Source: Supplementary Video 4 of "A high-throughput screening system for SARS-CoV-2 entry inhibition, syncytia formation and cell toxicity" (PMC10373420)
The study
The authors build a human cell line for imaging infection by VSV-eGFP-SARS-CoV-2, a replicating vesicular stomatitis virus that carries the SARS-CoV-2 Spike protein in place of its own glycoprotein, and use it to test natural products.

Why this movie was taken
It is the control for the films of compound-treated cells. SiHa cells (human cervical cancer line) stably express ACE2-Cerulean (blue, the virus receptor, at the membrane) and H2B-mCherry (red, nuclei/chromatin). eGFP (green) is made from the virus and reports infection. The caption says only "control"; it is taken to be virus without test compound, as a separate film covers uninfected cells. Whether DMSO was added is not stated for this film. Panels: blue top left, green top right, red bottom left, merge bottom right. Confocal, 20X objective with 2x zoom, one frame per hour. The printed clock (h:min:s) runs from 0 to 21 h; imaging began about 4 h after infection. Scale bar 50 µm.

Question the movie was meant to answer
Do cells in this field become infected, do they fuse with one another, and if so when?

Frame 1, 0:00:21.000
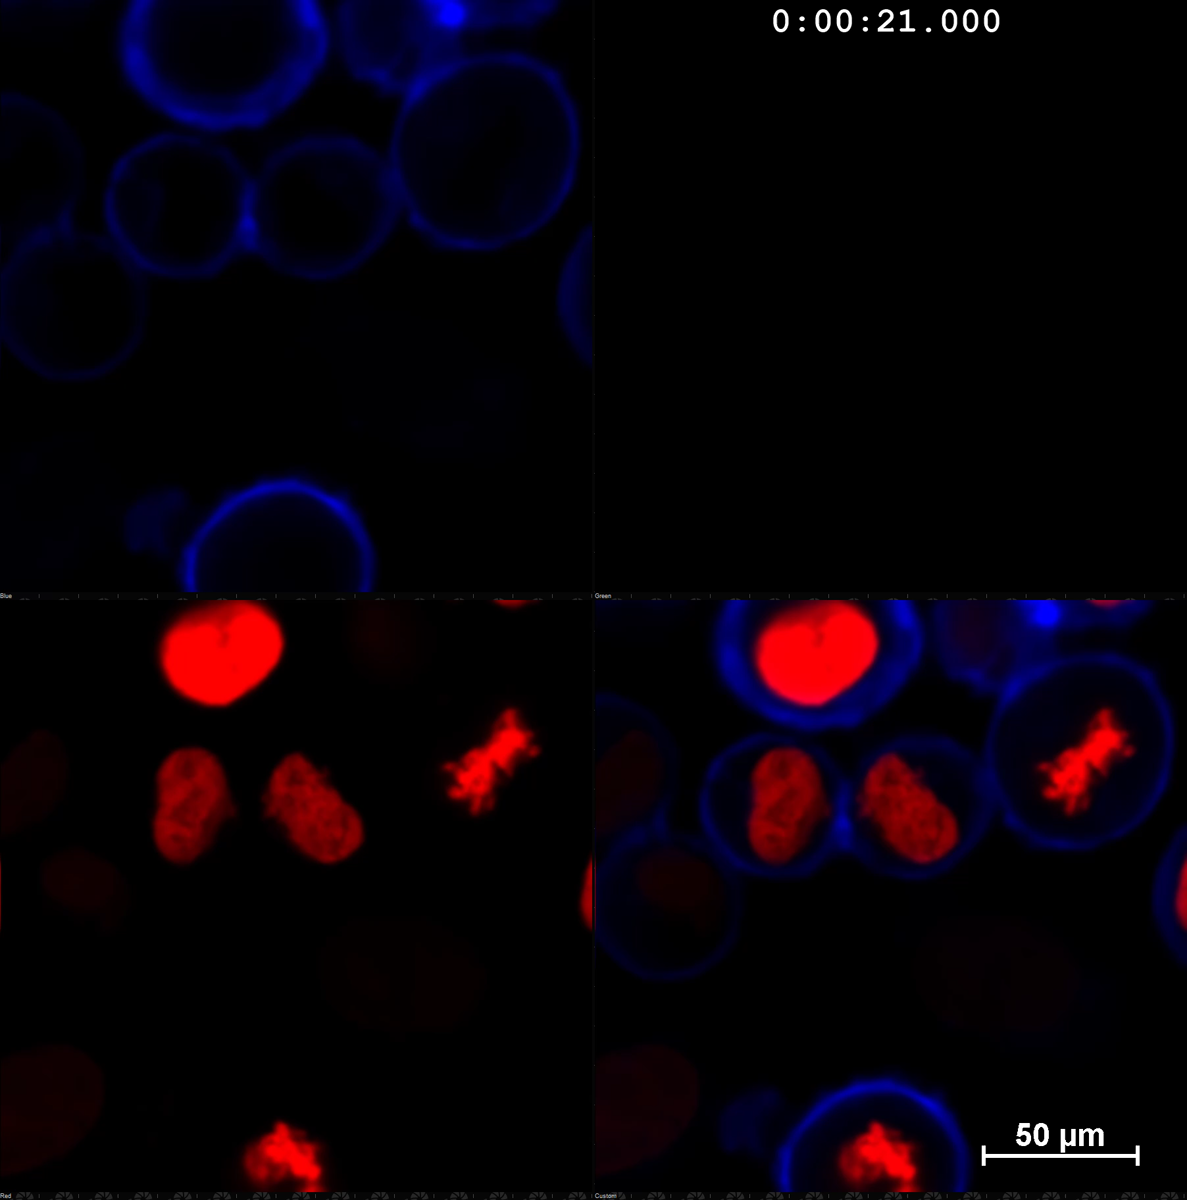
These SiHa cells are built to report both ends of a Spike-driven infection. ACE2-Cerulean at the plasma membrane is the receptor that Spike binds, and H2B-mCherry marks chromatin, so nuclei can be counted within each cell outline. From other work, once Spike has fused the viral and cell membranes, the VSV polymerase transcribes the RNA genome in the cytoplasm, yielding eGFP along with new Spike. Spike that reaches the cell surface can engage ACE2 on a neighbour and merge the two cells into a syncytium. The film asks whether and when these steps occur without test compound.

About 4 h after infection, no cell shows detectable eGFP. Virus may already be inside, with too little reporter to see, or these cells may not yet be infected. ACE2 rims still separate touching neighbours, and the clearly outlined cells each hold one nucleus or chromosome set, so fusion is not evident. The cell cycle is running: one rounded cell has its chromosomes gathered in a ragged metaphase-like plate, and another, at the field's lower edge, also has condensed chromosomes. Two smaller adjoining cells with matching interphase nuclei are probably recent daughters. ACE2 and H2B signals vary between cells, through expression level or focal depth.

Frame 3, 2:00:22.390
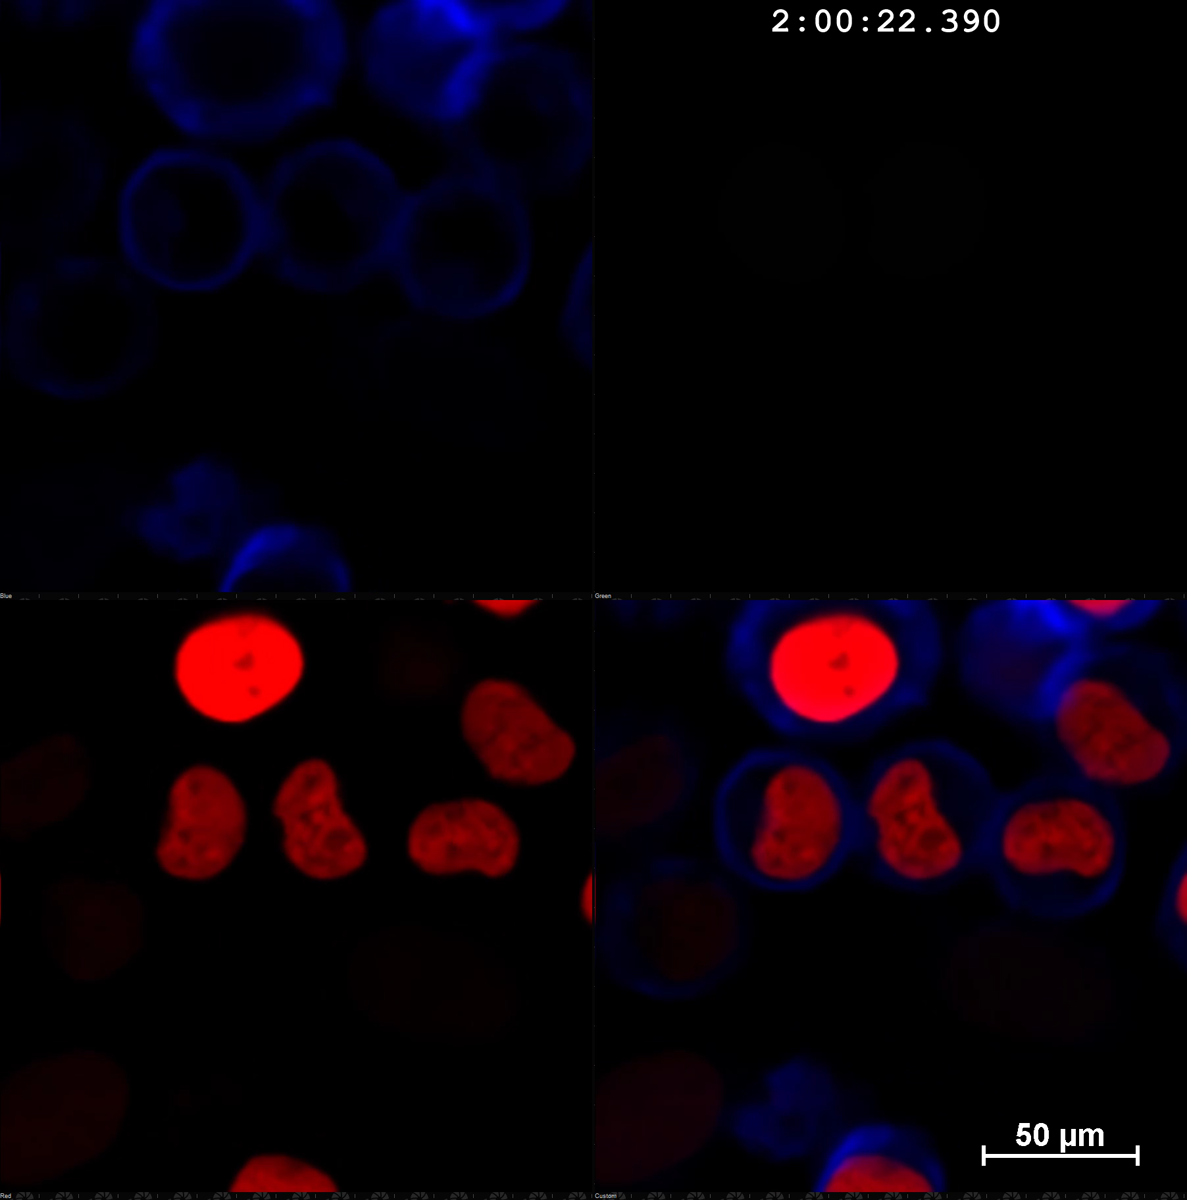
The rounded metaphase cell has divided, so host proliferation continues about 6 h into infection. By 1 h on the clock its chromosomes had separated into two still-condensed sets, each inside its own ACE2 rim. By 2 h both daughters have smooth interphase nuclei that have spread to about one and a half times their area an hour earlier, so mitotic exit is complete. The cell at the lower edge also returns to interphase: its chromatin decondenses inside a smaller outline, probably after a division whose sister lies outside the field.

Viral expression is still below detection. A barely visible haze over the adjoining pair thought to be recent daughters is identical at 1 and 2 h and absent from the overlaid view, so it is not evidence of eGFP. These cells may already carry viral RNA without enough reporter to see, or may not yet be infected.

Fusion is still not evident. The new nuclei arose by division, and the clearly outlined cells keep one nucleus each.

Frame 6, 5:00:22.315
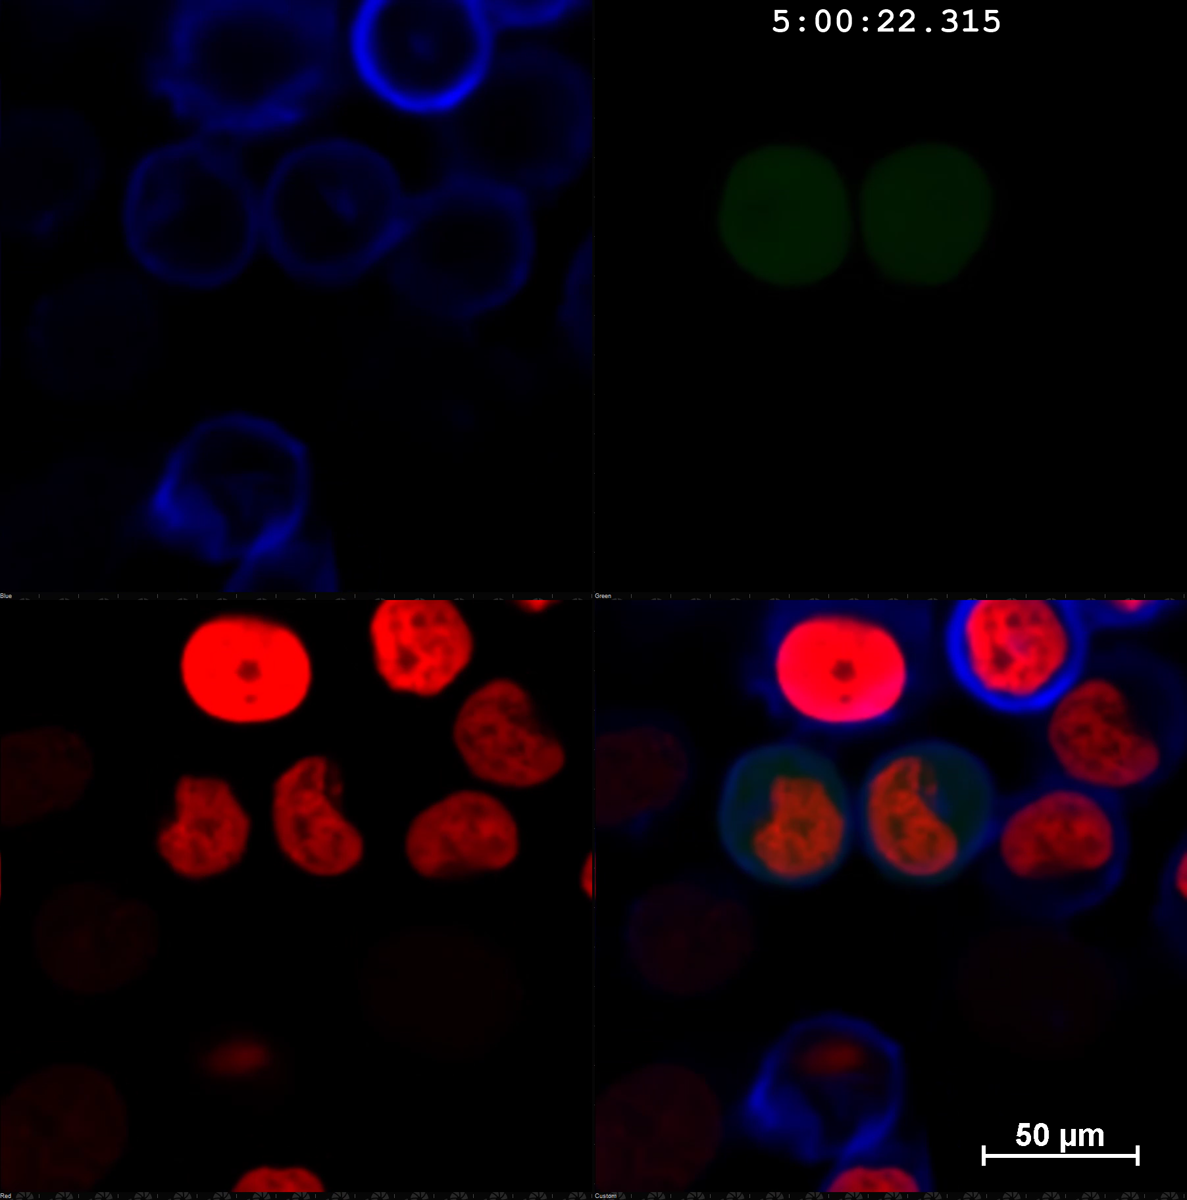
The adjoining pair is now clearly infected: by about 9 h after infection, both cells express eGFP from the viral genome. A first trace appears in both at 3 h on the clock, becomes plain at 4 h and more than doubles by 5 h, consistent with viral transcription amplifying as new templates and polymerase accumulate. eGFP fills nucleus as well as cytoplasm, as expected of a small free protein crossing nuclear pores. The two cells start together and stay within about a quarter of each other. If they are sisters, this fits infection inherited from their mother but doesn't prove it.

Fusion has not occurred. ACE2 rims still divide the pair, each with one nucleus, and the third cell touching one of them stays eGFP-negative; an open cytoplasmic bridge should let eGFP spread. Spike may still be too scarce at the surface.

The infected nuclei are deeply notched, with some ACE2 beside them, perhaps in Golgi or endosomes. eGFP-negative neighbours also have indented nuclei, so this isn't clearly viral damage. Two other ACE2-positive cells have come into the focal plane and remain eGFP-negative.

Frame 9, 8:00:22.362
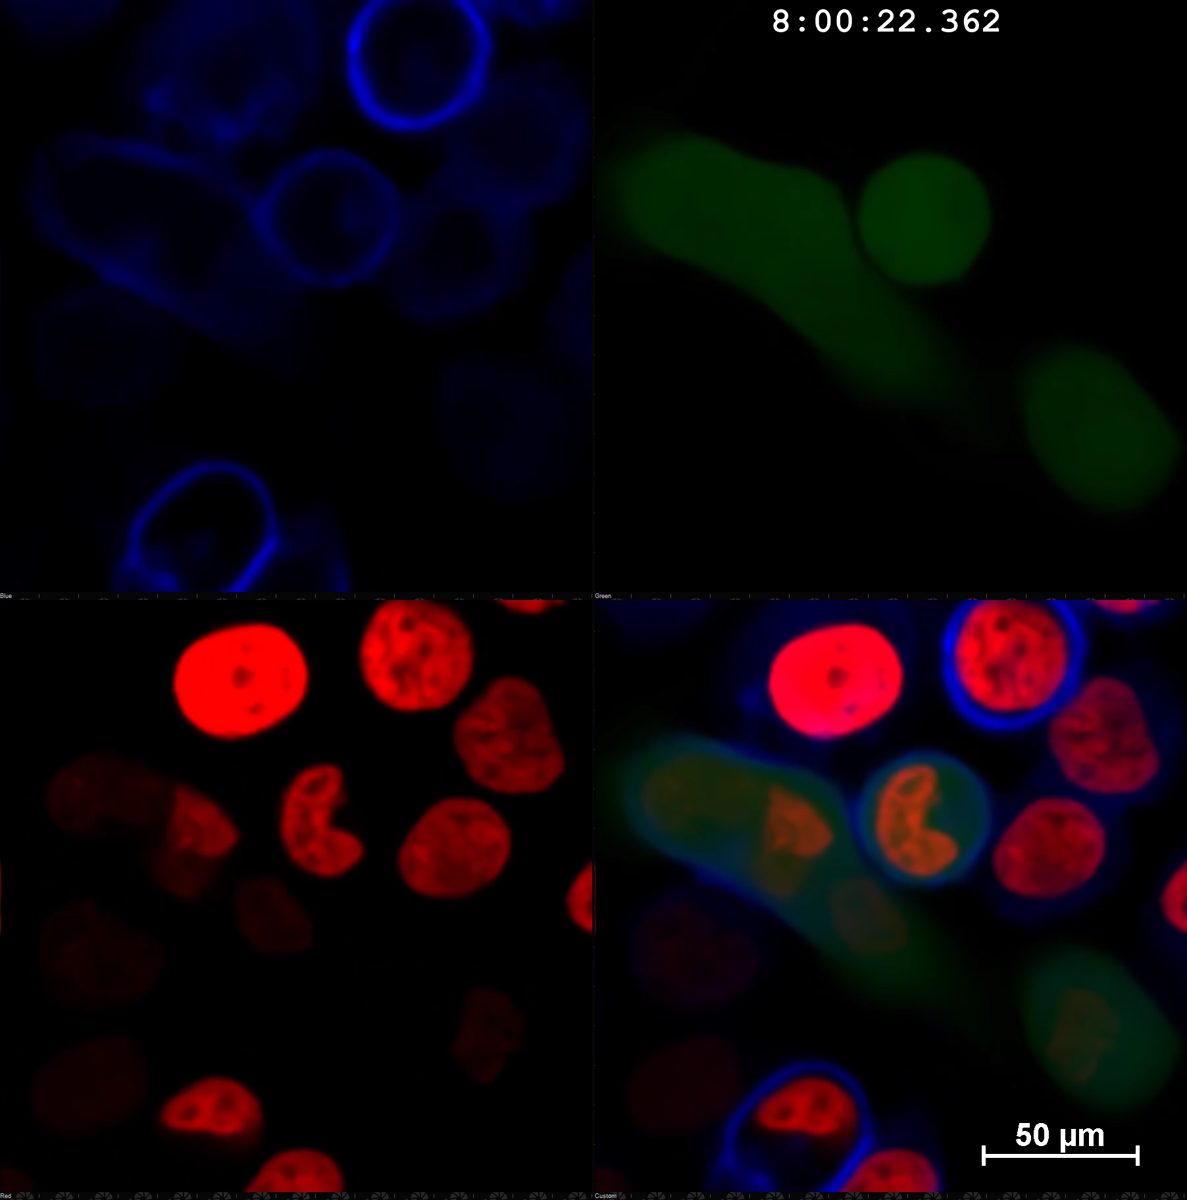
The infected cells have begun to fuse. Between 7 and 8 h on the clock, about 11-12 h after infection, one eGFP-positive sister merged with at least two neighbours: a dim-H2B cell that had been eGFP-negative, and probably one daughter of a cell that had just divided nearby. Continuous eGFP fills one elongated body holding at least three nuclei, with no clear ACE2 boundary between them. The negative partner reached the sister's eGFP level within one frame, better explained by cytoplasmic mixing than by new infection. Spike probably engaged ACE2 on the neighbours, but isn't labelled.

The divided cell had no detectable eGFP at 6 h; at 7 h both daughters showed it, their chromosomes still condensed, so this pair was probably infected before fusion.

The other daughter keeps its own outline, yet its eGFP doubles by 8 h to nearly the syncytium's level and a dim eGFP neck points toward it. Viral expression could do this; so could a surviving division bridge to its fused sister, since daughters stay joined by a thin bridge after mitosis [PMC7994562].

The second original sister keeps its rim, and its contacting neighbour stays negative, so contact alone doesn't guarantee prompt fusion. Its eGFP falls by about a fifth, so dilution in the syncytium isn't the only reason signal drops.

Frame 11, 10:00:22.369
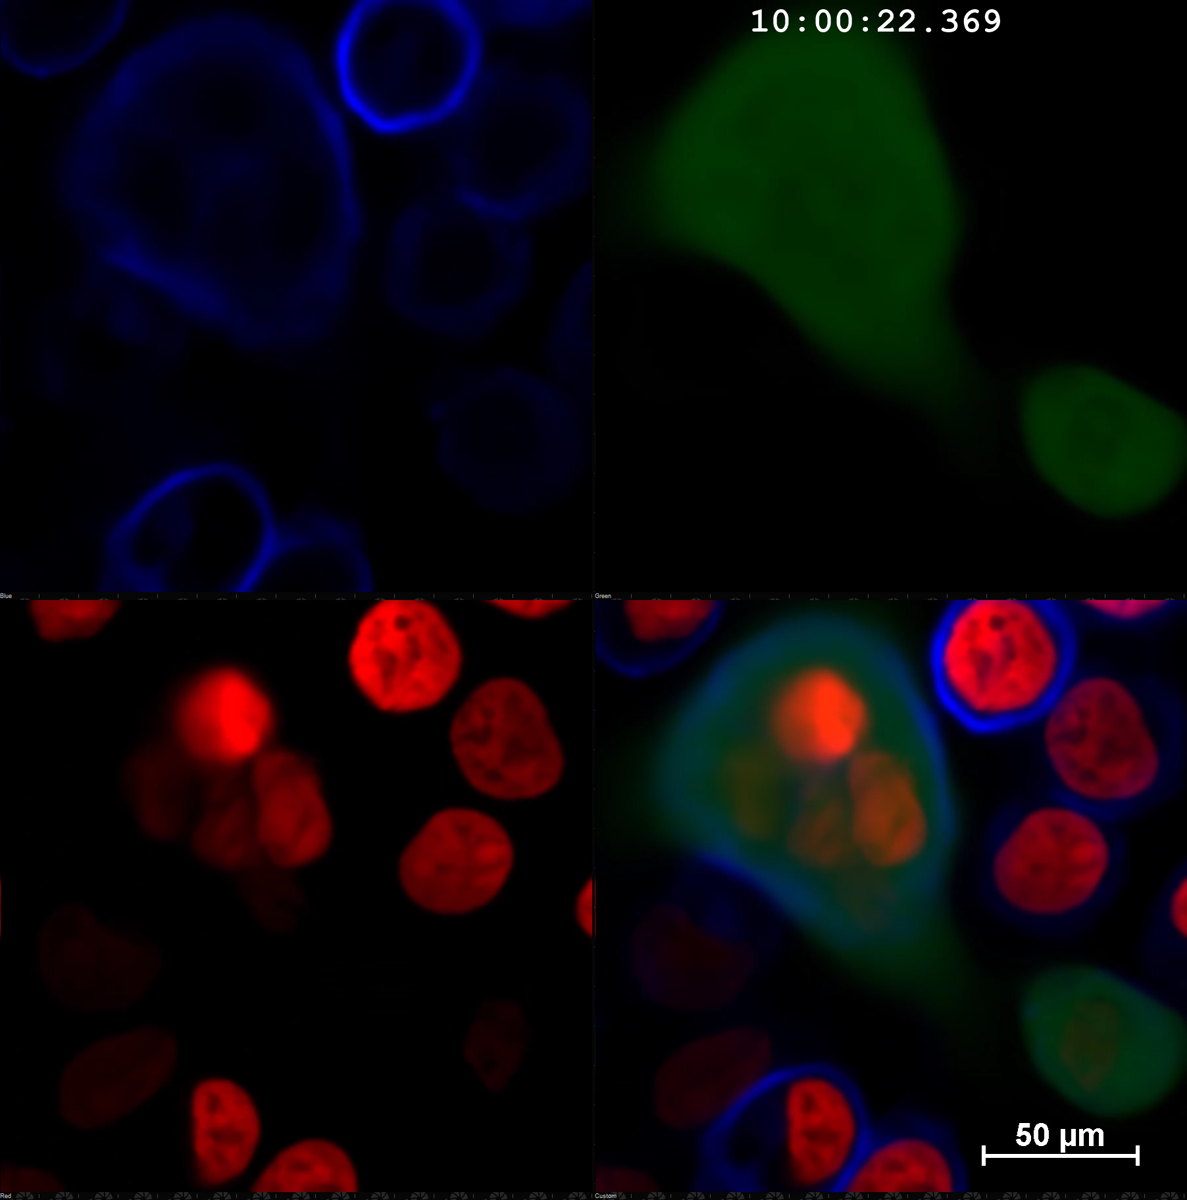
The syncytium grows in two steps, recruiting first an uninfected-looking cell and then the remaining original sister. By 9 h on the clock, the eGFP-negative neighbour with the brightest H2B has filled with eGFP and joins the syncytium, though much of its ACE2 outline persists, as expected soon after a fusion pore widens. By 10 h the sister's rim is gone too, and one ACE2 outline encloses at least five nuclei. Both mergers fit Spike-ACE2 fusion at contacts.

The nuclei draw together as the cell rounds up. In muscle syncytia, dynein pulls newly added nuclei inward along microtubules [PMC9917663]; here, cortical contraction could also contribute. The brightest nucleus loses its texture, but it is partly out of focus, so chromatin damage can't be inferred.

eGFP in the syncytium rises by about a third from 8 to 10 h although it has taken in an eGFP-negative cell. The bright sister adds some, but a rise already under way suggests continued synthesis. The infected daughter keeps its own outline while its eGFP rises in step, so a narrow connection isn't excluded. The ACE2-rich cell beside the syncytium stays eGFP-negative, so abundant receptor doesn't ensure prompt fusion.

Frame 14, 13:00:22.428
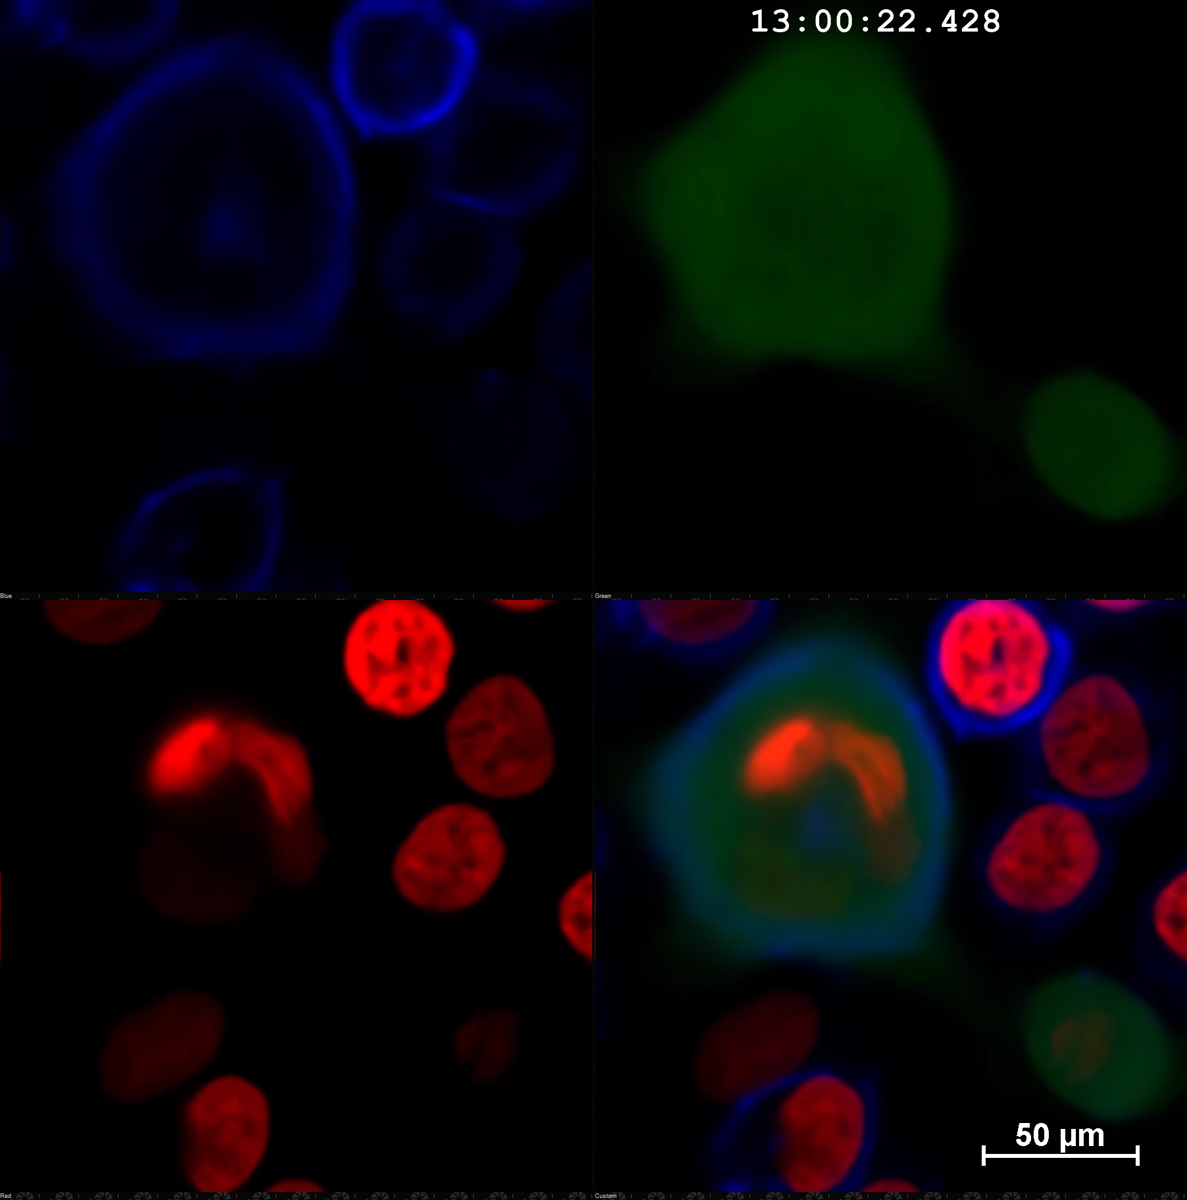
The syncytium takes in another uninfected-looking neighbour, then spends two hours reorganising. Between 10 and 11 h on the clock, a weakly ACE2-positive, dim-H2B cell touching its margin lost its separate rim. eGFP filled that area and its nucleus came inside the shared outline, making at least six nuclei, though overlap now hides some. The ACE2-rich cell on the other side stays negative, so receptor level in this plane doesn't predict who fuses.

The new nucleus then travels inward, nearly 40 µm in 3 h, while the body rounds up. The nuclei settle in an arc, bent around a central patch of internal ACE2 that is not brighter in eGFP, so it marks membrane rather than thicker cytoplasm. In other Spike-ACE2 syncytia nuclei also clump centrally [PMC8104966]. The patch may be pooled Golgi or endosomes around gathered centrosomes, neither of which is labelled. This would favour microtubule-based gathering, though rounding could contribute.

No further fusion is evident by 13 h. The infected daughter keeps its own outline; the faint eGFP haze reaching toward it doesn't establish a cytoplasmic bridge.

